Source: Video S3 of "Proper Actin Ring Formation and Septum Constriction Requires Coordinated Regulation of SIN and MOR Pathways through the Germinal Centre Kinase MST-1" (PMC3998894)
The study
The authors characterise MST-1, a kinase of this filamentous fungus, and its relation to two kinase networks, SIN (septation initiation) and MOR (morphogenesis). Fungal septa (cross walls) are built with a cortex-associated actomyosin ring, and N. crassa septa keep a pore.

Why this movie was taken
To follow septum formation in a living hypha of the mst-1 deletion strain (Δmst-1); a companion movie shows wild type. Green is BNI-1-GFP, a functional fusion of the only formin in N. crassa, used to follow the septal ring. Blue is Calcofluor White, which stains the cell wall. Single panel: a 4D reconstruction (3D rendering of z-stacks over time), shown in an oblique view with x, y, z axes in the corner. The background grid is 5 µm. There are 9 time points, 90 s apart, and the printed clock runs from 00:00 to 12:00 (min:s). The paper does not say what the green specks outside the hypha are.

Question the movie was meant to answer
In cells lacking MST-1, how is BNI-1 arranged at a septation site, and how do its shape and position change over time?

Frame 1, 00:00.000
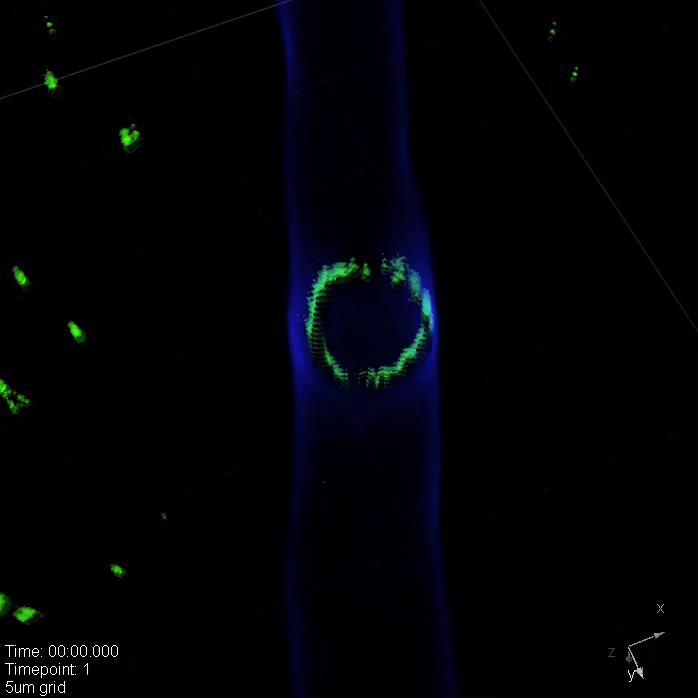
A Neurospora hypha is a walled tube of shared cytoplasm, which septa divide into compartments while leaving a pore for traffic. To build a septum, the hypha gathers cortical actin cables and myosin at a site, and the formin BNI-1, which builds actin filaments, joins as the cables condense into a ring; chitin synthase arrives shortly before constriction (PMC4011870). As the ring constricts, the membrane folds in and wall is laid down behind it. In fission yeast, SIN kinases coordinate constriction with septum synthesis (PMC7661037). This hypha lacks MST-1, a kinase being tested for its links to SIN and MOR, so the movie asks whether BNI-1 still gathers into one flat, closed ring that narrows in place.

At this first time point the hypha has already chosen a site and assembled BNI-1 there, in a ring lying against the cortex and spanning nearly the full hyphal width, so little or no constriction has occurred. Calcofluor White is already about four times brighter in the walls beside the ring than farther along the hypha, so local wall deposition has probably begun, but no clear cross wall shows inside the ring. BNI-1 is uneven: two gaps interrupt it, on the near and far faces where wall staining is also weakest, so those faces may simply be captured poorly. On one side two arcs seem to overlap rather than join, so the ring may not be flat or closed.

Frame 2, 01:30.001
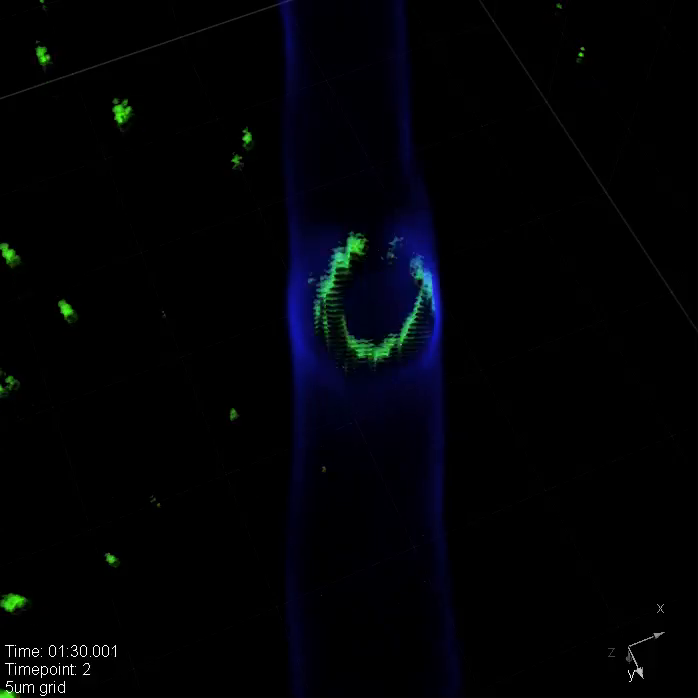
The hypha seems to be starting to constrict its septal ring, but unevenly. On one flank BNI-1 has moved inward from the side wall, narrowing the opening by about a quarter, while a fainter strand stays behind at the cortex; on the opposite flank BNI-1 still touches the wall. Probably myosin is pulling on actin made by the formin, and part of the array has not been gathered into the same bundle.

BNI-1 now runs continuously across one face of the hypha, where there was a gap, but has thinned to fragments across the other, leaving a horseshoe whose two ends do not line up. That fits an open or slightly helical array, though a focus shift could bring one face into the stack and lose the other. The ring's apparent shift along the hypha is not clear migration, because the outside specks shift similarly.

Calcofluor White has risen by more than two fifths on both sides of the far face and in the margin the free flank has left, while the side walls farther along do not brighten. New wall is therefore probably being added at the site, though no distinct cross wall is resolved.

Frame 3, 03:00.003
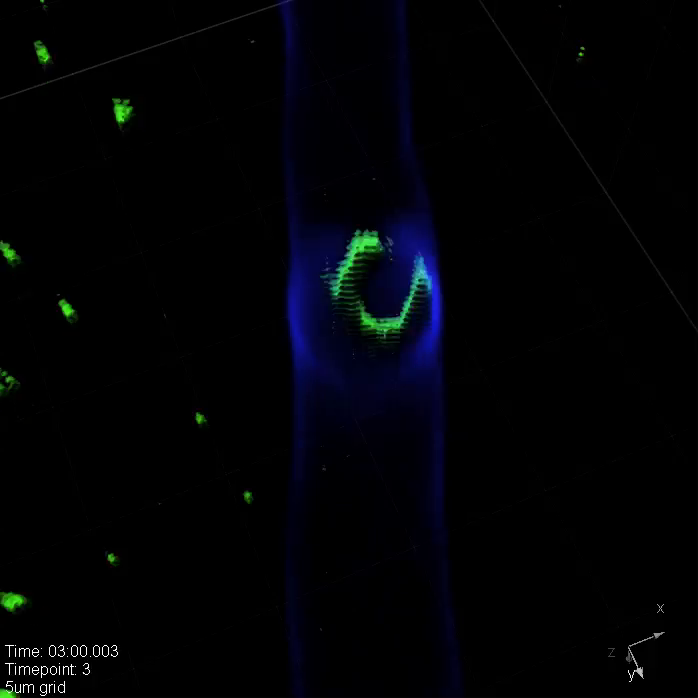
The hypha is now clearly constricting its BNI-1 array, but off centre. The flank that had begun to move in and the face toward the viewer both travel inward, narrowing the opening by roughly a third, while the opposite flank still ends against the side wall. The outside specks beside the hypha mostly hold position, so this is real ingression, not drift.

Myosin is probably drawing the filaments together: the strand left at the cortex is reduced to fragments, having merged or disassembled, and BNI-1 looks denser at the free end. The horseshoe has not closed, and its ends remain offset. An open array could still constrict if its ends are anchored to the membrane. Uneven anchoring or wall synthesis could explain the lopsidedness, although poor signal at one depth may exaggerate the gap.

Calcofluor White strengthens a little more in the space behind the retreating flank, consistent with septal wall following the ring. It rises most, by roughly a third, in the wall beside the stationary flank, while the opposite wall holds level and the side walls farther away fade. The hypha may therefore be adding wall unevenly too.

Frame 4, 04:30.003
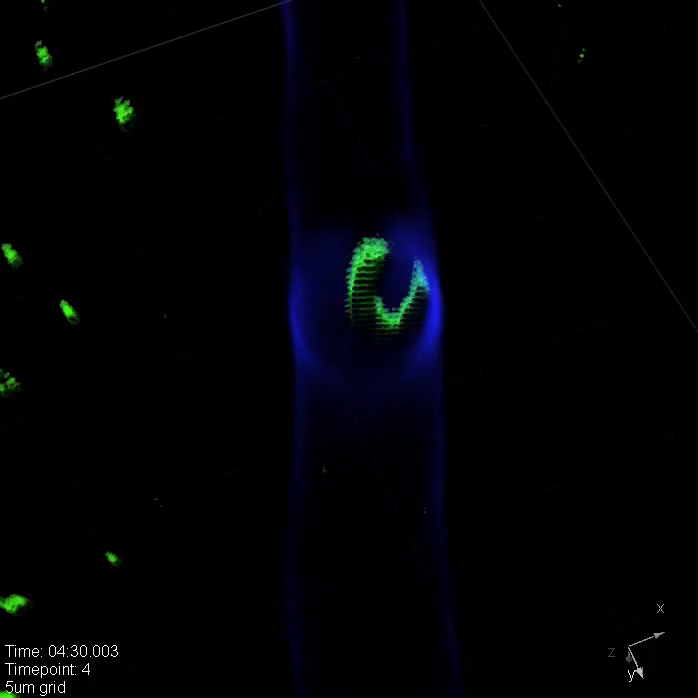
The hypha keeps constricting its BNI-1 array, still from one side. The free flank has moved further inward, trimming the array's overall width by about a fifth to a quarter and its inner opening by about two fifths, while the opposite end stays beside the side wall. The array is therefore closing toward an off-centre point, as expected if that end remains anchored to the cortex while myosin draws in the rest.

BNI-1 has also gathered up: the loose strands trailing from the moving flank are gone, and the curve toward the viewer has tightened from a broad U to a V. The flank remains a broad band rather than a thin cord, so filaments may not be fully compacted, though the rendering's depth stretch could widen it. The gap and offset ends persist, which favours an open array over a passing focus shift, but consistently poor signal at that depth remains possible.

Calcofluor White rises again in the wall beside the stationary arm, while the opposite wall and the side walls farther away fade. Wall is therefore probably being added most on the side the array is closing toward. The vacated space stays only faintly stained, so any septal wall there is probably thin or seen obliquely.

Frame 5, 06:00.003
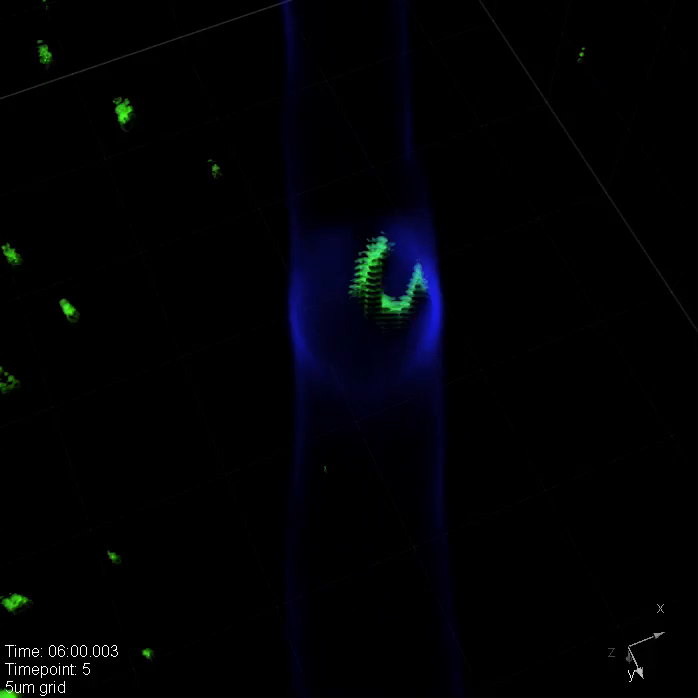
The hypha is still constricting its BNI-1 array, but more slowly and mainly from the face toward the viewer. There BNI-1 has moved inward and the opening has shortened, while the outside specks hold still. The free flank has barely narrowed the array's overall width this time, and the opposite end remains beside the side wall, as expected if it is anchored there.

The curve toward the viewer has flattened from a V back to a blunt U, so my earlier V was a passing shape rather than steady tightening. The free flank now has a slimmer end and a ragged outer fringe, so filaments are probably still being gathered or shed there rather than packed into one cord. The far side remains open, now over five time points, which fits an array that constricts without closing, although poor signal at that depth is not excluded.

Calcofluor White is almost unchanged around the septum but fades by about a sixth along the side walls farther away, probably by bleaching. A steady signal at the site may therefore hide continuing wall addition, although no distinct cross wall is resolved at this angle.

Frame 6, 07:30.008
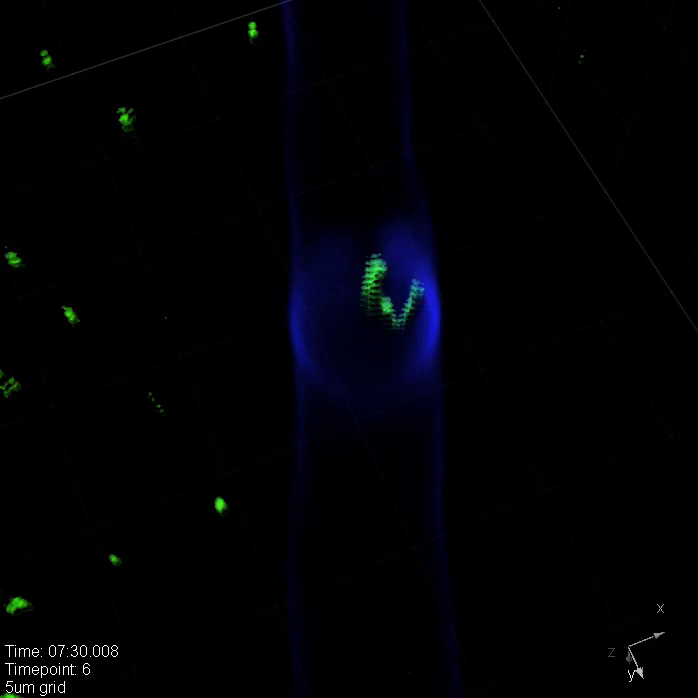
The hypha appears to be condensing its BNI-1 array more than closing its opening. The free flank has lost its ragged outer fringe and is clearly slimmer, trimming the array's overall width by about a fifth, yet its inner edge has hardly advanced. Filaments are probably being bundled or disassembled along the trailing side; the frames cannot separate compaction from loss of formin.

Both ends have drawn back toward the curve by more than the small drift of the outside specks, so the array is shorter, but the gap and offset between them remain. An open array could shorten this way as actin turns over at its ends, though fading signal at depth would look similar. The other arm still lies beside the side wall.

The curve facing the viewer is a V again, so its alternation with a U is not a reliable measure of progress. BNI-1 is thinner there, with a dense patch beside it, suggesting uneven redistribution. Calcofluor White holds its extent around the site and brightens slightly only in the wall beside the stationary arm, consistent with wall still being added on that side.

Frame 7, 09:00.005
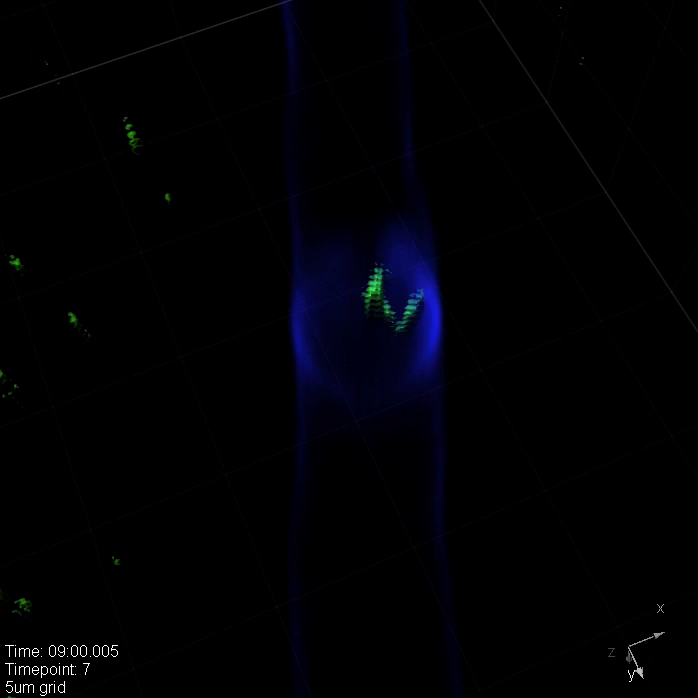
The hypha has nearly stalled in narrowing this array. BNI-1 spans almost the same width as 90 s ago, the free flank's inner edge has barely moved, and the curve facing the viewer shifts only about as far as the outside specks drift. The two ends again draw back slightly more than that drift, so the array is a little shorter, still open and still offset.

BNI-1 is dimmer along the free flank, and the dense patch near the curve has dispersed. Formin may be leaving as actin turns over late in constriction, but several outside specks have also faded or vanished, so bleaching or a display threshold could explain the dimming. It could also trim faint ends, which weakens my earlier reading of end shortening as turnover.

The other arm remains beside the side wall, where Calcofluor White is strongest. Wall staining is otherwise almost unchanged, with no distinct cross wall, so septum completion cannot be judged here.

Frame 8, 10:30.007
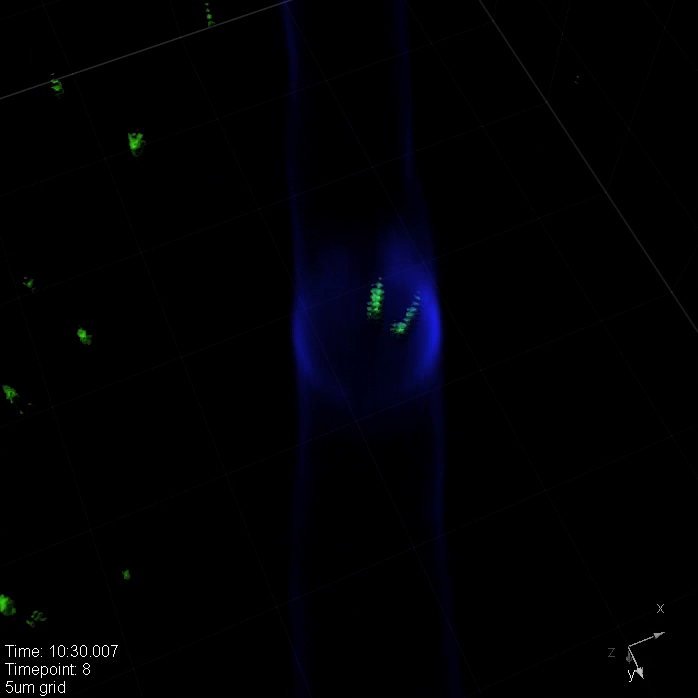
The hypha appears to be losing BNI-1 from this array, which now breaks into two pieces rather than closing. The thin strand joining the free flank to the curve is no longer detected, leaving a shorter, slimmer flank and a separate arm beside the side wall, with a small patch at its base. Overall width falls by about a sixth, mostly through loss of the arm's outer tip, and the space between the pieces does not clearly narrow, so this looks like thinning or disassembly more than constriction. Formin is probably leaving as actin turns over. In wild-type Neurospora, formin follows the septum's growing edge and disappears once septation is complete (PMC4011870), so loss by itself need not mean failure.

Several outside specks are brighter or newly visible, so bleaching, which I offered for the earlier dimming, now looks less likely. The specks have shifted noticeably, however, so a focus change could have dropped the connecting face and could account for the shortened far end.

Calcofluor White is little changed and still strongest beside the anchored arm. Without a visible cross wall, I cannot tell whether BNI-1 is leaving a finished septum or an incomplete one.

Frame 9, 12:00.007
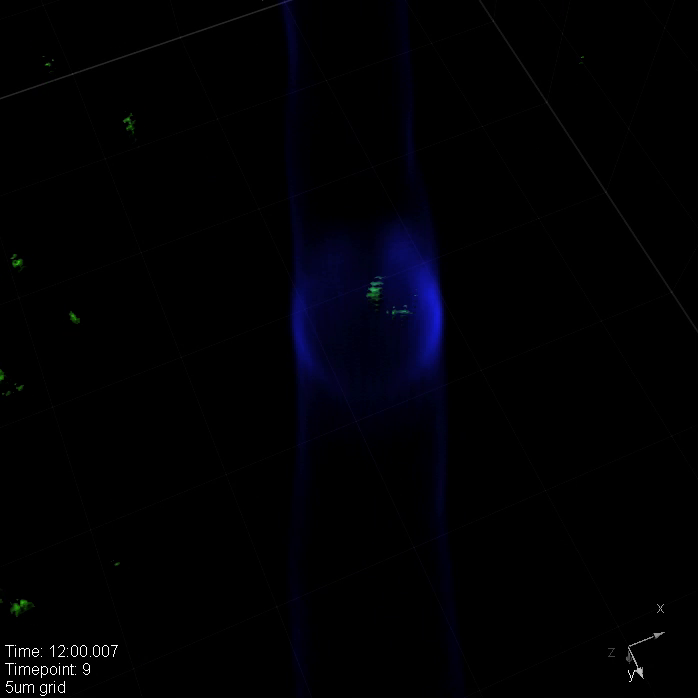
The hypha keeps losing detectable BNI-1 without drawing it into a closed ring. The arm beside the side wall, the end I took as anchored, is reduced to a few dots, leaving a short transverse strand at its base and a shorter, dimmer free flank. The strand's shift along the hypha matches the drift of the outside specks, so it is not migration; overall width shrinks mostly because the arm vanished, not because the free flank moved in.

Formin is probably leaving as actin disassembles, but the outside specks have also faded, so bleaching or the display threshold may exaggerate the loss. Calcofluor White is about level around the site once drift is allowed for, and still strongest beside the lost arm, so further wall addition in this interval is not clear; no complete septum or pore is resolved.

Across 12 minutes, this Δmst-1 hypha constricted a gapped, offset array off centre, then thinned and fragmented it. In the companion wild-type movie, BNI-1 narrows concentrically as an essentially closed ring and still encircles a small central opening at 18 minutes. That makes loss of MST-1 a plausible cause, though one hypha of each kind, seen from different angles, cannot settle it, and poor signal at depth may widen this gap.

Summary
A Neurospora hypha divides its cytoplasm by constricting a cortical actomyosin ring while wall is laid down behind it. The formin BNI-1 builds actin and helps mature the ring, and myosin probably provides the pull.

At 00:00 this Δmst-1 hypha already had BNI-1 around most of its cortex, with gaps and arcs that overlapped rather than joined, and wall staining was already strong beside it. From 01:30 to 04:30 one flank and the near face moved inward, while the opposite arm stayed beside the side wall, so a horseshoe with offset ends constricted off centre and its opening shrank to about a third of its starting width. By 06:00 constriction had slowed. Until 09:00 the free flank mainly slimmed and the array shortened, while its inner edge hardly moved. At 10:30 BNI-1 split into two pieces, and at 12:00 only a short flank, a transverse strand and a few dots remained. Calcofluor White rose around the site by 01:30, then mainly in the wall beside the stationary arm through 04:30. It later stayed strong there while the side walls farther away faded by more than half, consistent with local wall addition. No completed septum or pore was resolved.

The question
The movie answers this for one hypha. BNI-1 formed a cortical array that was gapped and offset at 00:00 and an open horseshoe from 01:30 to 09:00, best seen at 03:00 and 06:00. It constricted eccentrically, its centre moving toward the stationary arm by nearly a fifth of the starting width, with little evidence of migration along the hypha beyond shared drift. It then thinned and broke up at 10:30 and 12:00 without forming a closed ring. In the companion wild-type movie BNI-1 stays an essentially closed, centred ring as it narrows, and is still present at 18:00. The contrast supports a defect in ring shape and centring without MST-1, but there is one hypha of each kind and the viewing angles differ. The offset ends suggest a slightly helical or non-planar array, but weak signal at depth and the oblique rendering leave its true geometry uncertain. The movie starts after assembly, so it cannot show how the defect arose.

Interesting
First, constriction and wall staining were both lopsided. The stationary arm lay where the side wall bulges outward, and Calcofluor White there roughly doubled while the opposite wall faded by about a third. Local wall synthesis or cortical anchoring might hold that side, or wall may simply accumulate where the array stays longest. I am fairly sure of the asymmetry but unsure of its cause. Imaging a chitin synthase with BNI-1 in many hyphae, and cutting the arm by laser, would test this.

Second, BNI-1 broke up while a space between its pieces remained. In wild-type Neurospora formin disappears after septation is complete (PMC4011870), so it may be leaving an off-centre pore; alternatively the array may fail before the septum is finished. Confidence is moderate, since bleaching may contribute. Myosin and actin markers, cytoplasmic flow through the site and electron microscopy would help distinguish these.

Third, wall staining on the far face has a dark stretch close to where BNI-1 stayed open. It was already there at 00:00, and the near face, where BNI-1 became continuous, also stains weakly. It is therefore more likely a limit of viewing those faces than wall missing where the array is absent. If so, it also warns that the BNI-1 gap may look wider than it is, although the wild-type ring shows no comparable gap. Imaging the septum from the opposite side or face-on would test it.

